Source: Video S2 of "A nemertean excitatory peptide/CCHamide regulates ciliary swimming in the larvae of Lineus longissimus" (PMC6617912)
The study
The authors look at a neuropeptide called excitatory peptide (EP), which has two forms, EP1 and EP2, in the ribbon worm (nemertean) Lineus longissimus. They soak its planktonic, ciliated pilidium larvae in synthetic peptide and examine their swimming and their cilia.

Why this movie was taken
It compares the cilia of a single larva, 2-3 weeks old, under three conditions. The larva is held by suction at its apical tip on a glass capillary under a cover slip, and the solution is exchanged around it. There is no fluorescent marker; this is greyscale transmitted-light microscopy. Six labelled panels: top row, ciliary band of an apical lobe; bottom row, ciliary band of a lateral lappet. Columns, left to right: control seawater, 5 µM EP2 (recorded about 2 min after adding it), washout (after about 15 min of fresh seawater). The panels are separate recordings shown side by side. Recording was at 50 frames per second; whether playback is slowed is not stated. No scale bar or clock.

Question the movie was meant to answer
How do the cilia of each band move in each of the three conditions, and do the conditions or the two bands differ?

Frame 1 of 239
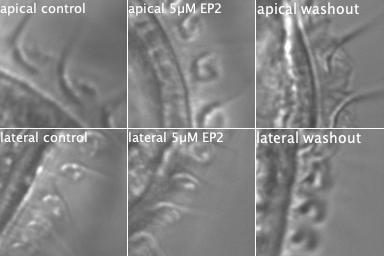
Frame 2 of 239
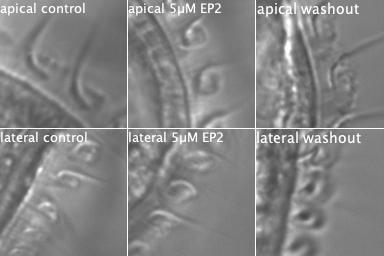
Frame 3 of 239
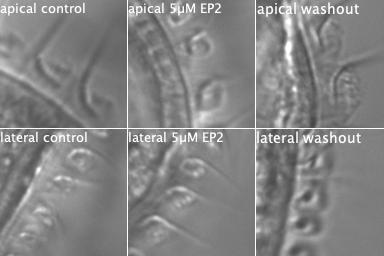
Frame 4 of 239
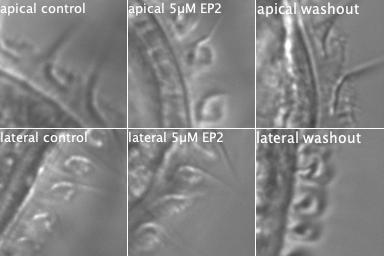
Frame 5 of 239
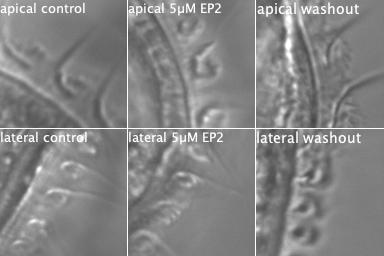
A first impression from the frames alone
The apical band beats faster in EP2 and returns near control after washout, with no loss of coordination. Frames: apical cilia in EP2 return to the same phase in about four movie frames, against about four and a half in control and washout. My notes put the rise at about 13 to 16%, present in every interval, including the first 72 frames when the tissue was nearly still. Waves keep one direction and shafts still extend. Inference: the peptide quickens dynein-driven beating without changing stroke polarity or coupling between neighbours. It could act on receptors of the ciliated cells or through the marginal nerve. It could also act by removing a tonic slowing signal; the movie cannot separate these. One larva and one recording per condition leave temperature, mounting and exact site as alternatives.

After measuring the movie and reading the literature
A worm's own peptide speeds its larva's cilia
In the one ribbon worm larva filmed, cilia of the upper lobe beat about 14% faster in the peptide EP2 and slow again after washing, which is the result the paper itself reports from twelve larvae.

First, what cannot be settled here. The movie holds one larva with one recording per condition, at visibly different places, so it cannot by itself prove that the peptide is the cause. No scrambled peptide, synaptic block or receptor localisation in the larva was found in what I read.

The beat-rate observation is right. Apical cilia repeat every 4.55 movie frames in control, 3.97 in EP2 and 4.59 after washout. In 48-frame windows at 50 frames per second the means are 10.98, 12.58 and 11.12 beats per second, a rise of 13 to 15%. Eight of eight EP2 windows exceed every control and washout window. The margin over washout is thin: in frames 145-192 the washed band reached about 12 beats per second on all five sampled lines, against 12.1 to 12.25 in EP2's slowest stretch. Recovery is therefore real on average but not steady. The lateral band of this larva changed by only 2%, within scatter.

On coordination, waves travel mainly in one direction in 20 of 20 line-windows in control, 20 of 20 in EP2 and 18 of 20 in washout; a second index gives 17, 18 and 20 of 20. Crests are ordered and shafts extend by eye. A first single line looked least one-directional in EP2 (0.60 of power, against 0.88 and 0.81). Direction is kept; strength of coupling and stroke polarity were not measured.

The best explanation is the paper's own: EP2 raises ciliary beat frequency. Fig. 5f shows it in twelve paired larvae, apical control against EP2 p=2.3e-6 and EP2 against washout p=1.6e-4. Average washout remains above control (p=9.0e-3), and the lateral band also speeds up significantly (p=1.8e-4), which this larva hardly shows. The authors report that solution exchange alone speeds cilia for less than two minutes, and they exchanged seawater twice before the control recording. Larvae also swim higher in 5 µM peptide and return after washing (Fig. 4).

Mechanism is inferred. One EP receptor responds at nanomolar levels in cultured cells, and EP-positive nerves reach the nerve under the band. Neither separates action on ciliated cells from action through the nerve or removal of a slowing signal. The first reader's dynein and coupling statements go beyond the pixels. At 25 µM or more, rhythmic beating stops, so kept order applies to 5 µM only.

A later review already cites the effect and describes many cilioexcitatory peptides in Platynereis. The finding is real and already the published result; nothing of weight is new.

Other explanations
Different site, focus or temperature between recordings: about 10% as main cause in this larva; the panels show different places and within-panel rate varies by up to about 1 Hz, but the paired n=12 data argue against it as the general cause.
Solution exchange: about 3%; it does speed cilia, but the authors say this is gone in under 2 min, and control was also recorded 2 min after an exchange.
Different frame interval per panel: about 2%; Methods give 50 fps and no frames repeat, but a resampled panel cannot be excluded from the file. Video S3's control peak at 0.485 cycles/frame suggests that movie may be subsampled; S2's rates fall within Fig. 5f.
Aliasing of a faster beat: about 1%; crests can be followed between frames. The paper used the same 50 fps, so its agreement is not independent.
Ciliated-cell receptor, marginal nerve, or removal of a slowing signal: cannot be separated.

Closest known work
PMC6617912 (source; opened): same animal, peptide, dose, bands and result in 12 larvae. Left over: only a wave-direction count in one larva, which is descriptive.
PMC7017327 (review; opened by passages): cites EP1/EP2 raising beat frequency in Lineus; 9 of 11 tested neuropeptides are cilioexcitatory in Platynereis, a different animal and peptides.
PMC8557429 (opened by passages): nemertean peptide survey; includes EP and cites the source; no ciliary test in passages read.

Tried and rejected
Duplicate frames: none. Slow drift as cause: difference survives cubic detrending by window. Wavelength comparison (57, 43, 51 px): dropped, different sites, unknown scale. Lateral control line peak at 14.45 Hz: unreliable, weak signal on moving tissue. Single-line direction share: replaced by five lines by four windows. Video S3 as replicate: different dose, control peak near the sampling limit, and peptide half moves and is out of focus.

